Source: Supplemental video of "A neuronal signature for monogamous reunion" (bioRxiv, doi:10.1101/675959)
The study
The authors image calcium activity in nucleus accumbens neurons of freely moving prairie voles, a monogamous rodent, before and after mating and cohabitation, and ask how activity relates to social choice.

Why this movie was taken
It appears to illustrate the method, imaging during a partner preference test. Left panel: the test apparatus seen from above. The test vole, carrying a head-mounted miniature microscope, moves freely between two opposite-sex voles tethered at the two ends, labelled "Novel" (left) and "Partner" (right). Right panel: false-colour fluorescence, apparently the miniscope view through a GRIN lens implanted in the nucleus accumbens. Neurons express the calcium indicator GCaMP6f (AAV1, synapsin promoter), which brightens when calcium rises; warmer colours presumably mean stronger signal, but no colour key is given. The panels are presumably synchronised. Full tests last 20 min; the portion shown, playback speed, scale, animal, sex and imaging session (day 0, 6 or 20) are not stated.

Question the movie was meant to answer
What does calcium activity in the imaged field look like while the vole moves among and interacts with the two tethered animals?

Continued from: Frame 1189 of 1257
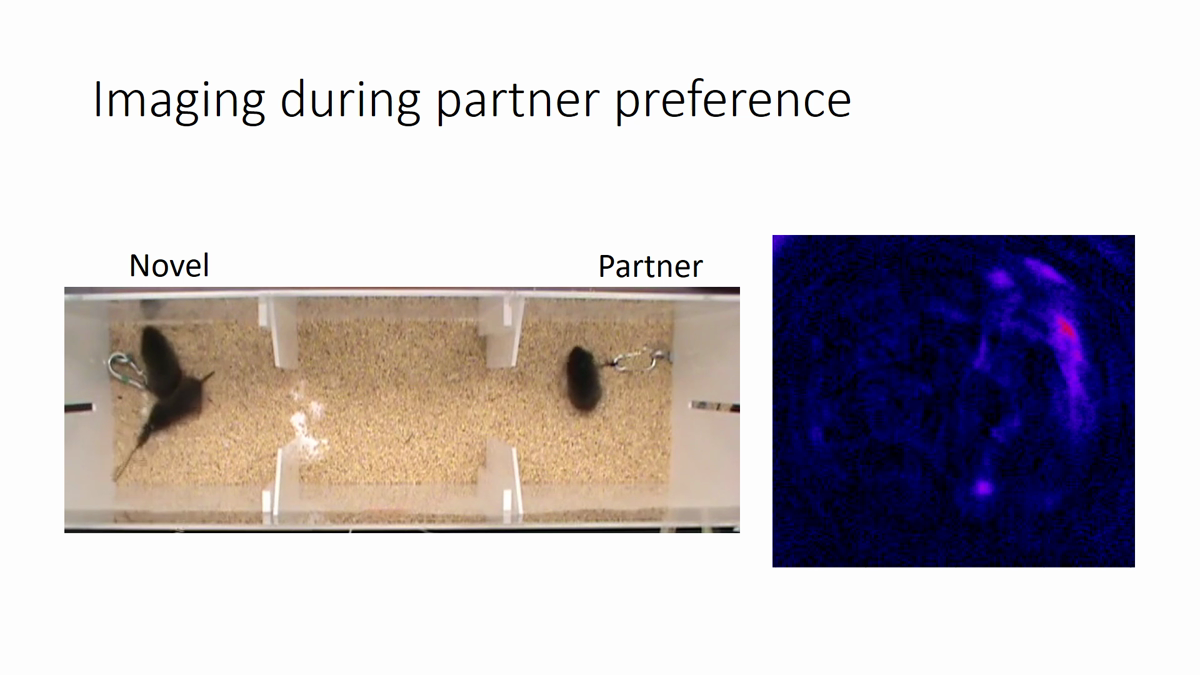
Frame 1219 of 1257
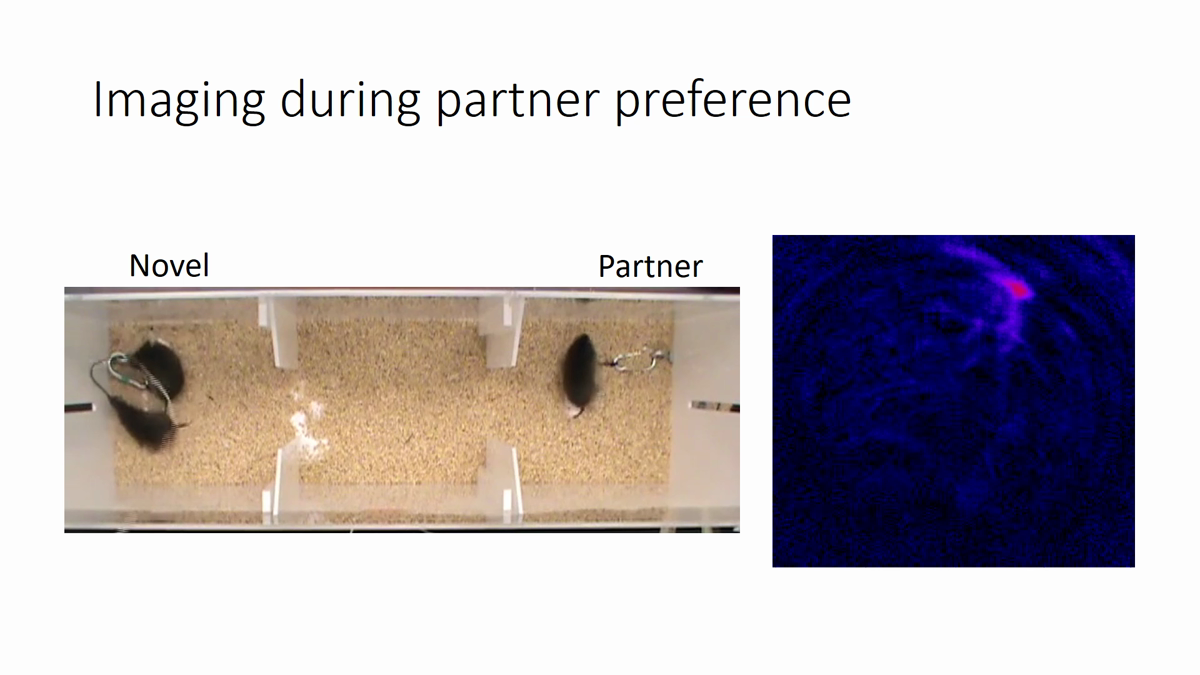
The accumbens lets its wide joint burst run down almost to silence, then fires a strong new upper source while the test vole stays with the stranger. The compact lower soma fades first, the elongated rim group shrinks to its brightest spot, and that spot declines slowly in place. This again suggests separate neurons with different firing durations, although the broad rim glow could include neuropil. A weak lower glow that appears afterwards lies on one of the fixed strands, so it is better explained by background than by another cell.

The voles shift gradually beside each other through this decay, then turn more tightly around the tether as the upper source flares. Movement could have helped recruit it, but similar turning accompanied earlier lulls. The new peak is offset from the burst's upper source while the rim residue holds its position, favouring another cell. It lies where the strongest source of a joint burst beside the partner lay, so one neuron is probably active with both animals. Branching glow appears with it, so dendrites are possible here, but out-of-focus light bounded by vessels remains likely.

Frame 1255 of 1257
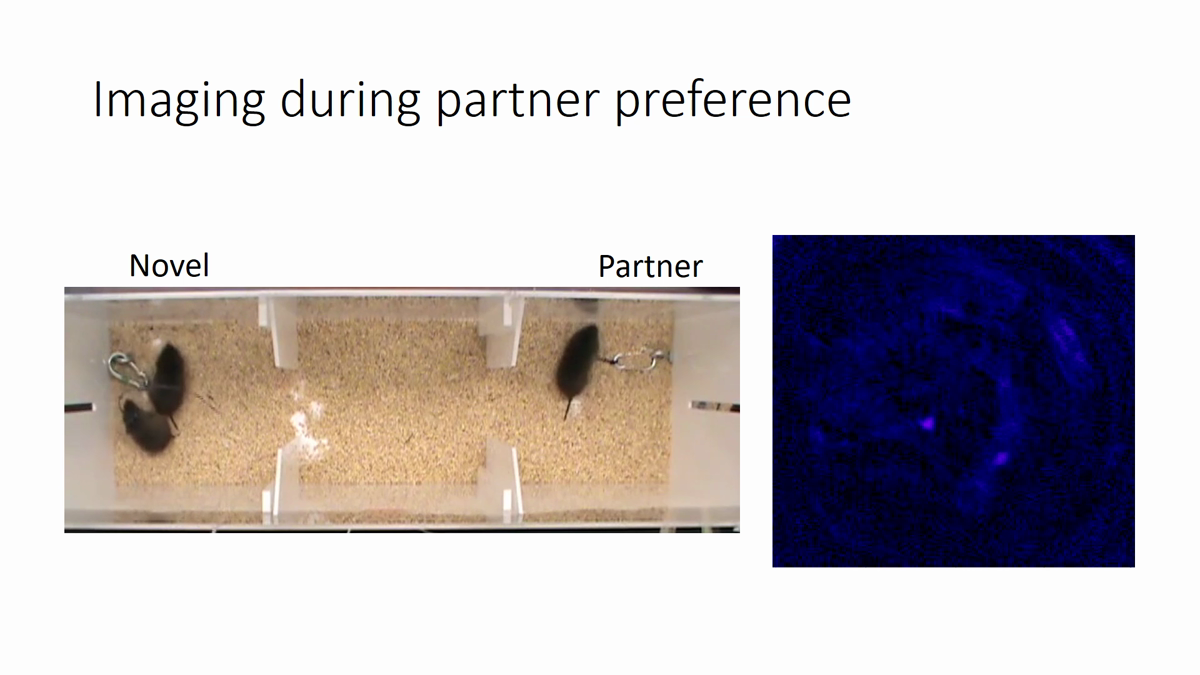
The accumbens lets its strong upper source run down, then recruits a few different cells as the movie nears its end, with the test vole still beside the stranger. The upper source brightens slightly further, then loses half its signal in about nine frames and fades in place, as expected when firing stops and calcium clears. Its branching glow collapses while the peak is still strong, so light spilling from that soma explains it poorly; faster-clearing dendrites or separate out-of-focus cells fit better.

Two rim sources flare meanwhile, and the narrower one outlasts its diffuse neighbour, again suggesting separate drive. The voles hold close contact through the following decline. As they shift and loosen slightly, another rim source rises, then two weak compact central sources, probably somata, light together.

Movement may have helped recruit this last group, but similar shifts accompanied lulls. Across the movie, sparse turnover and joint bursts occur beside both animals, and several sources fire at the same fixed positions with each, so those cells are not exclusive to one animal. One visit to the partner cannot establish graded selectivity without repeated approaches.

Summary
Spiny neurons of the nucleus accumbens normally rest near silence and fire when excitatory inputs converge. Firing admits calcium, which GCaMP6f reports with a slower decay. In this movie, small and changing sets of neurons, mostly seen as compact sources, brightened and faded at fixed positions, in a field that drifted by only about 1% of its width.

With the stranger (frames 1 to about 588), single-cell turnover alternated with lulls and with joint bursts (193 to 223 and 310 to 350). One soma outlasted its neighbours (235), probably through continued firing. As the test vole crossed to its partner (589 to 613), active groups followed one another. During partner contact (about 613 to 1018), firing in sequence, a long lull with only weak sources (646 to 768), joint bursts (868 to 900 and 976 to 990) and a different long-lasting peripheral soma appeared. Another handover accompanied departure and the return (1021 to 1042). At the stranger, two distant cells fired together once contact was made (1057 to 1063), the field quietened, then bursts resumed (1114 to 1231). Shared input probably produced the joint bursts, but its source is unknown.

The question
The movie partly answers it. It shows clearly what activity looks like: sparse, brief, shifting calcium events, with occasional joint bursts and near-silent periods, beside the stranger (1, 214, 382, 1189) and the partner (640, 745, 961, 1009). Proximity alone does not set activity. Frame-to-frame movement in the arena did not predict the appearance of new signal either (rank correlation near 0), although that measure includes all three animals and misses sniffing. Handovers accompany both crossings, but locomotion, odour or expected contact could explain them.

Position allows some cells to be followed. About eight sources fired at the same place beside both animals; one upper soma lit at 247, 331 and 586 with the stranger and at 940 and 1012 with the partner. These cells are not exclusive to one animal. A few strong sources, such as the central soma at 802, were clearly seen only beside the partner, but with one partner visit this may be chance.

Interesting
1. Some neurons outlast others recruited in the same burst (235, 985 to 1009). The two clearest cases lie more than one soma width apart, so they are different cells, one beside each animal. One upper soma lost half its signal in 9 frames after one burst and 18 after another, so the indicator alone does not set the decay. Prolonged firing is the likely cause; I am fairly confident. Extracted traces with spike inference, and D1- or D2-specific GCaMP, would test whether it marks a cell type.

2. A rim source was strong on each crossing, but the two are different sources (598 to 607 and 1036). The first also fired beside the stranger (217, 1228); the second fired beside the stranger (427) and weakly beside the partner (922). Neither is a dedicated approach cell, though each could still be helped by locomotion. I am confident in the positions, less in what drives them. Track cells across many approaches, including to an empty chamber or an object, with speed matched.

3. Joint bursts and lulls alternate while posture barely changes (313 to 355, 889 to 961). In other striatal recordings, clustered co-activity is strongest at rest and is shaped by dopamine (PMC12844889), so bursts in a still animal need not be social. Sniffing, arousal or dopamine might gate shared input. I am fairly confident in the alternation, less so in neural synchrony, since background light contributes. Use background-corrected traces with head accelerometry, respiration recording and a dopamine sensor.

